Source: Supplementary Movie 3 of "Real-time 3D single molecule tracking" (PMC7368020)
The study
The authors build a microscope (3D-SMART) meant to follow one freely diffusing fluorescent molecule. A laser spot scans a small volume (1 × 1 × 2 µm), photon arrivals give the molecule's position, and a piezoelectric stage moves to re-centre it. They test it on dyes, proteins, DNA and RNA in solution.

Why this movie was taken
It is part of the protein test. The target is bovine serum albumin (BSA) labelled with the red dye Atto 647N, in 73.5 wt% glycerol-PBS at room temperature; there are no cells. Labelling is non-specific, so the number of dyes per protein is not fixed. This is a plotted readout, not a camera image. Top: 3D trajectory from the tracking, axes in µm; the line colour changes along the path (presumably with time; no key is given). Bottom left: fluorescence intensity (kHz) against time, on an axis of about 46 s. Bottom right: photon readout at each XY laser scan position (5 × 5 grid, colour scale 0 to 30).

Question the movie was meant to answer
How do the position and the fluorescence intensity of a tracked BSA molecule behave over time?

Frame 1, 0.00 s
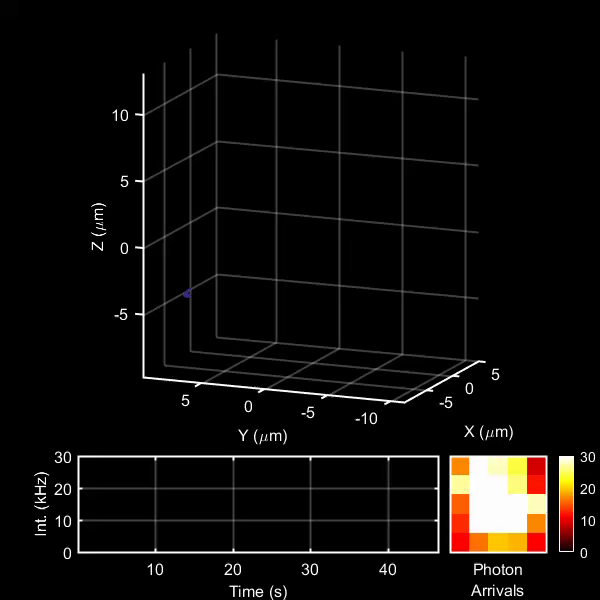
The system is bovine serum albumin, a compact, roughly 66 kDa blood protein that carries fatty acids and other ligands, drifting here in buffer thickened with glycerol. Nothing propels it: solvent molecules strike it from all sides and it takes a random walk. From its known hydrodynamic radius of about 3.5 nm, I would expect diffusion near 60 µm²/s in water but only around 2 µm²/s in this viscous mix, slow enough for the stage to keep up. The protein is seen only through its attached Atto 647N dyes. Because labelling is non-specific, one albumin may carry one dye or several, so brightness could later fall in steps as individual dyes bleach or go dark. The experiment asks how far the protein wanders, and how steadily its dyes emit, while it is followed.

At this moment the albumin appears to have just been captured. Its path is only a short, tangled stub, as expected from the first moments of a random walk. Photon arrivals peak in the middle of the scan and fall toward the edges, so the protein sits close to the centre of the scanned volume. The intensity trace is still empty, so neither dye number nor emission stability can be judged yet.

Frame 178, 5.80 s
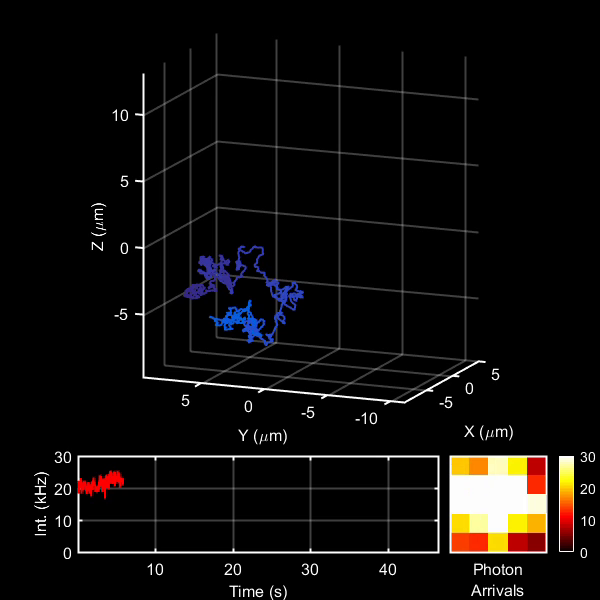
The albumin is diffusing through the glycerol mix with no lasting direction, as expected for a protein pushed only by solvent collisions. For about the first 2 s it keeps recrossing a small region. It then wanders off, passes near Z = 0, and by about 4 s has dropped several micrometres in Z before turning back into a new tangle. Tight knots and longer excursions both arise by chance in a random walk, and motion along the line of sight is foreshortened, so they need not mean binding or flow. A spread of roughly 7 to 9 µm in under 6 s fits the predicted diffusion of about 2 µm²/s.

The Atto 647N dyes emit continuously, at about 20 to 21 kHz and then nearer 23 kHz from about 4 s. No downward step shows a dye bleaching. The small rise is probably a change in detection with depth or in dye photophysics; dye number stays unknown. Photon arrivals still peak centrally, so the protein remains held.

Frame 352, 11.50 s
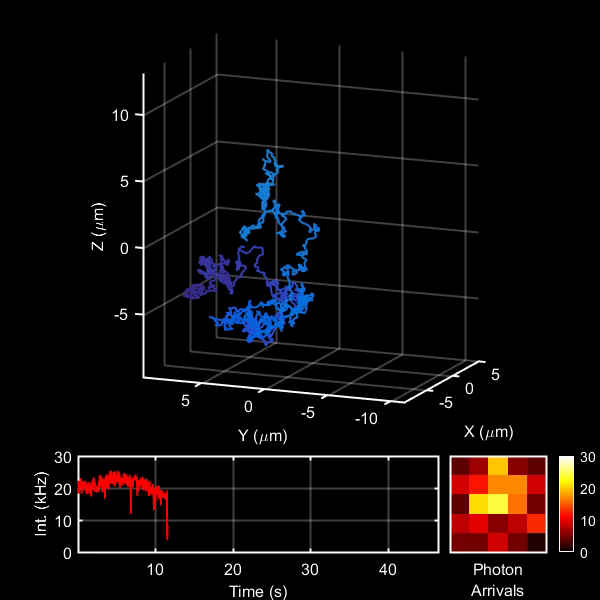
The albumin keeps diffusing, first trapped by chance near its earlier path, then carried on a long excursion. Until about 8.6 s it recrosses the low-Z region. Within the next second it climbs several micrometres, then wanders back and rises again to about Z = 7. That climb is fast for 2 µm²/s, so diffusion may be somewhat quicker than I predicted, though chance could also produce it and slow convection cannot be excluded from one path.

Dye emission eases from about 23 to 18 kHz as the protein gains height. This supports the earlier guess that detection varies with depth, although gradual photophysical change remains possible. Brief drops near 6.8 and 9.8 s recover, so they are probably dyes entering short-lived dark states rather than bleaching. A deeper drop to about 4 kHz is happening now. Photon arrivals are sparse but still strongest near the centre, suggesting dimming more than escape; whether it is blinking or bleaching is not yet clear.

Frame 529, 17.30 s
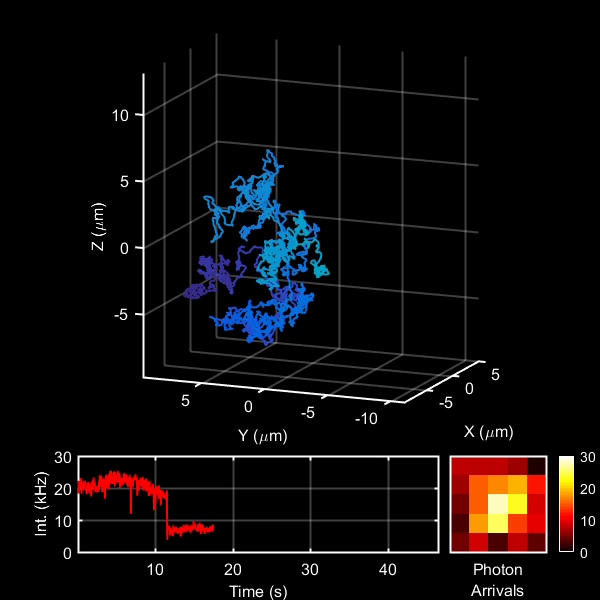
The albumin has lost most of its emission but keeps diffusing. At about 11.5 s the light falls within about 0.1 s, settles near 7 kHz, down from about 18, and stays there for almost 6 s. That answers the question left open earlier: this is no brief blink, so at least one Atto 647N dye has probably bleached or entered a long-lived dark state. The remaining light suggests that the protein carried more than one dye. Because the loss exceeds half, two dyes may have gone together, or the dyes were unequally bright or one now quenches another, and some of the remaining light may be background; dye number cannot be counted from this step.

The path continues without a visible jump, and photon arrivals keep a central peak, so the same protein is probably still held. It wanders at high Z until about 13.4 s, descends to just below Z = 0 by 13.8 s, tangles there, then strays toward lower Y. Its step-to-step mobility shows no clear change, as expected if only dye emission was lost. Emission rises from about 6.5 to 8 kHz as the protein descends, roughly 2% per µm. That is the same proportion as while it was bright, which strengthens the depth effect as a matter of detection rather than dye chemistry.

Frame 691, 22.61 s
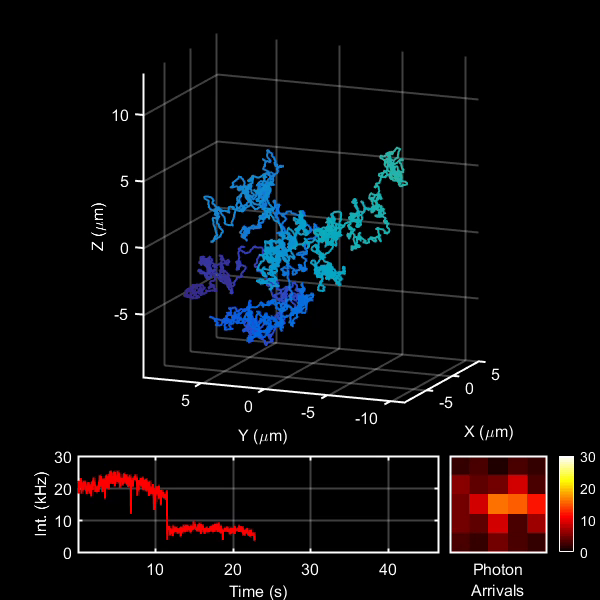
The albumin is diffusing into fluid it has not visited before, still by random walk. Until about 18.2 s it tangles low in the path. It then moves up to another tangle by 19 s, strays toward lower Y, and climbs again between about 20.8 and 21.7 s before recrossing a small region. The net move from the low tangle is roughly 9 to 10 µm as projected in about 4 s, longer than the 5.5 to 6 µm typical of a projected path at 2 µm²/s. Its mobility over a few tenths of a second is no higher than earlier, about 1 to 2 µm²/s, so the long run needs only a chance sequence of steps in one direction, not faster diffusion.

The remaining Atto 647N emission holds near 7 to 8 kHz, apart from a brief dip near 18.6 s that is probably a short dark state. It then sags toward 5 to 6 kHz as the protein rises. This gradual loss, unlike the earlier step, again favours weaker detection at height over bleaching. Few photons now arrive in each scan, so each position estimate is less certain, but over the whole interval they still pile up at the centre, so the protein is held.

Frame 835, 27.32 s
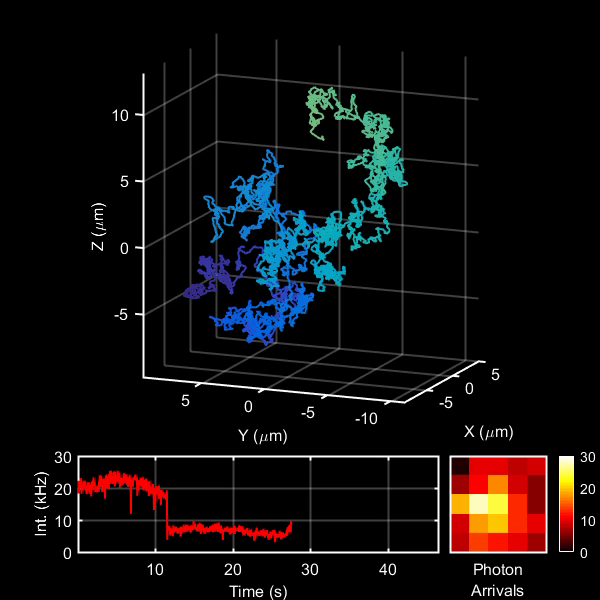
The albumin climbs to the highest part of its path so far, still by random walk, and then turns down. It recrosses one region until about 24.2 s, rises several micrometres by 25 s, crosses toward higher Y by about 26.5 s, peaks near Z = 11, and has dropped about 3 µm by the end. The net move, roughly 6 µm as projected, is what a projected walk at 2 µm²/s should give in this time, so this stretch needs neither flow nor faster diffusion.

The remaining Atto 647N emission holds near 5 to 6 kHz, then climbs over the last half second to about 8 kHz, with peaks near 9. The descent accounts for only a little of this: at the roughly 0.2 kHz per µm seen while the protein has been dim, 3 µm should add about 0.6 kHz. The photon arrivals keep the same central concentration while they increase, so the added light comes from the held protein rather than from general background. The dyes are therefore probably emitting more, perhaps as quenching eases or a dark dye begins to flicker back, although a second labelled albumin very close by cannot be excluded.

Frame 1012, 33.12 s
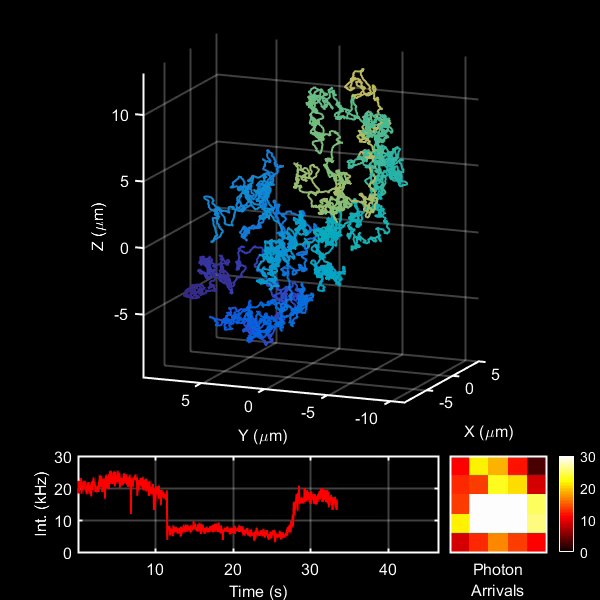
The labelled albumin is bright again, and its lost Atto 647N emission has probably come back. After the slow climb to 8 or 9 kHz, most of the return is a sudden jump at about 27.6 s, to near 15 kHz within about 0.1 s. Emission then works up to 18 to 20 kHz by 28.4 s and holds around 16 to 18 kHz. A jump this fast is what a dye leaving a long dark or quenched state should give, so the loss at 11.5 s was probably a long blink rather than bleaching. Depth cannot explain it, since the dimmer signal was only about 6 to 7 kHz at similar heights. A second labelled albumin taking over is possible but less likely: the path runs through the jump without an unusual step, two unbound albumins should part within tenths of a second, and the new level is within about 1 kHz of the level before the loss at the same height.

The path falls to about Z = 3 by 28.7 s, wanders sideways, then climbs roughly 9 µm between about 31.2 and 33 s, to a new high. One run of this size somewhere in a walk this long is not unusual by chance, and the mobility over a few tenths of a second is not clearly changed, so flow is not needed. The slide to about 15 or 16 kHz during this climb fits the depth effect.

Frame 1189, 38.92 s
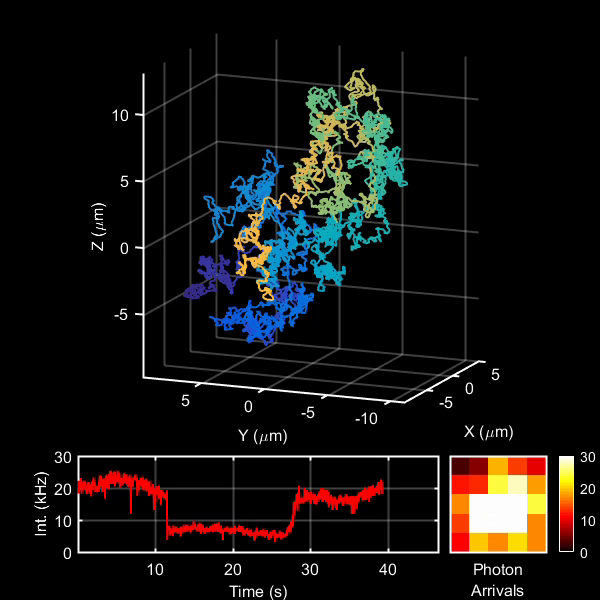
The bright labelled albumin drops through much of its explored range, still by random walk. It lingers high in the path until about 35.8 s, descends, crosses toward higher Y near 37 s, tangles, and ends well below Z = 0. The net move is about 16 to 17 µm as projected, against about 7 µm typical for a projected walk at 2 µm²/s. Because this long run reverses the previous climb, one steady flow is unlikely. The protein's mobility over a few tenths of a second stays near 2 µm²/s, so the distance comes from steps that happened to line up rather than from faster diffusion; a brief, slow convection cannot be excluded.

Emission wavers near 16 kHz, dips briefly near 35.5 s, probably a short dark state, then rises smoothly to about 20 kHz as the protein descends. This again fits the depth effect, at close to 2% per µm. By the end, emission at Z near -3 is about 20 kHz, within about 1 kHz of the early level at the same depth. Because non-specific labelling should make many albumins differ in brightness, this match favours the original albumin with its Atto 647N dyes recovered, though a similarly labelled one would look the same. Central photon arrivals show that tracking holds, not which molecule it is.

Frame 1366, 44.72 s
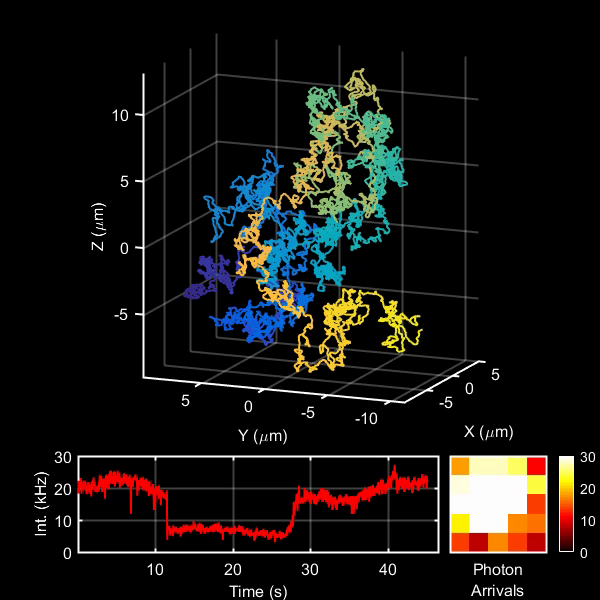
The labelled albumin keeps diffusing and enters fluid at low Z and lower Y that it had not visited before. It tangles briefly, drops to the lowest part of its path at about 40 to 41 s, and climbs into another tangle by 42.8 s. It then crosses toward lower Y and is recrossing a small region at the end. The net move is roughly 11 to 12 µm as projected, against about 7 µm typical for a projected walk at 2 µm²/s, but such a spread is well within chance. The protein's mobility over a few tenths of a second is about 2 µm²/s, as in earlier stretches, so neither faster diffusion nor a steady flow is needed.

Atto 647N emission climbs to about 27 kHz near 40.8 s, falls quickly, then holds at 21 to 22 kHz. The depth effect explains the slow climb to about 22 or 23 kHz, but the short peak rises above it and is probably a dye fluctuation or another labelled albumin passing through. No lasting loss step suggests bleaching since the recovery, and the broad, mostly central photon arrivals show that tracking holds. The level stays close to the early one at similar depth, which still favours the original albumin without proving it.

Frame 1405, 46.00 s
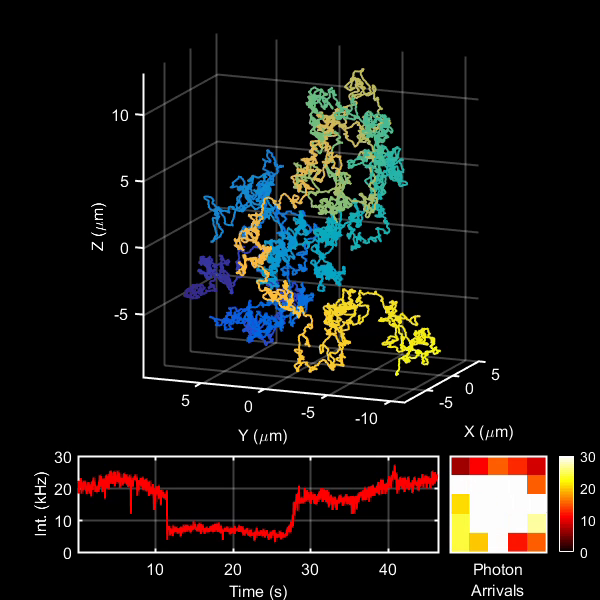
The albumin is still diffusing, now recrossing the small region of low Z and lower Y that it had just entered. It builds a compact tangle there until about 45.8 s, then in the last 0.2 s runs about 3 µm back across and below the tangle. The net move of roughly 3 to 4 µm in 1.3 s is what a projected walk at about 2 µm²/s should give.

Atto 647N emission edges up from about 21 to 23 or 24 kHz, perhaps because of depth, and photon arrivals stay mostly central. The record therefore ends with the protein bright and held, with no visible bleaching or escape. Over 46 s the movie shows a wandering path across about 20 µm in Z, and emission that is lost abruptly, stays low for about 16 s, then returns mostly in one jump to the brightness expected at each depth. Recovery of dyes on one albumin is the simplest reading; takeover by a second, equally bright albumin is not strictly excluded.

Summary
Bovine serum albumin moves here only because solvent molecules strike it, and glycerol slows that random walk enough for the stage to follow. Its position and light both come from attached Atto 647N dyes, whose number per protein is unknown. From 0 to 11.5 s the albumin wanders at low Z and then climbs, while emission stays near 18 to 23 kHz with brief recovering dips. At about 11.5 s emission drops within about 0.1 s to about 7 kHz. The dimmer protein keeps diffusing without a visible jump, reaching high Z by 27 s as its signal sags to 5 to 6 kHz. Emission creeps up to 8 or 9 kHz from about 26.9 s, jumps to near 15 kHz at about 27.6 s, approaches 20 kHz, then settles around 16 to 18 kHz. From about 36 s the bright albumin descends, later into new fluid at low Z and lower Y, and emission rises to about 23 kHz by 46 s. Tracking holds throughout. The molecule after 27.6 s is probably the same one, though this is not proven.

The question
The movie answers this largely. Position behaves like a random walk: tight tangles alternate with long runs in changing directions, across about 20 µm in Z (compare 11.50, 27.32 and 46.00 s). Measured along the projected path, mobility is about 2 to 2.5 µm²/s before, during and after the dim period, close to the roughly 2 µm²/s expected for albumin in this glycerol mix. Intensity is steady over seconds but not constant: it falls by more than half at 11.5 s (11.50 s frame), stays low for about 16 s (27.32 s), then returns to a bright level (33.12, 38.92 and 46.00 s). The return is mostly one jump, the path is continuous across it, and the recovered brightness matches the early brightness at the same depth to within about 1.5 kHz. This favours long blinking of dyes on one albumin, and the study titles the record photo-blinking. A second albumin of equal brightness is not strictly excluded.

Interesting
First, more than half of the light goes and comes back almost at once, after a slow half-second climb. If the albumin carries two or more dyes, one might enter a long dark state that also quenches its neighbour, and the slow climb could be that quenching easing; my confidence is low. Albumin with a known number of dyes, and fluorescence lifetime during tracking, would test this; a much lower protein concentration would rule out takeover.

Second, emission falls by about 2% per µm as the protein climbs and recovers as it descends, in the same proportion whether bright or dim. The same tendency appears in the study's recording of a free dye, so it probably reflects detection changing with depth, not dye chemistry; I am fairly sure. Fixed beads at known heights would test it, and correction would make dye steps easier to read.

Third, the vertical steps imply mobility about 1.5 times the sideways value. Diffusion in plain fluid should be equal in all directions, and the free-dye recording shows a similar, smaller bias, so it is probably a property of the tracker or its Z scale rather than flow; my confidence is moderate. Driving a bead along a known path would test this. The long runs themselves need no faster diffusion, since runs of this size arise by chance in a walk of this length.

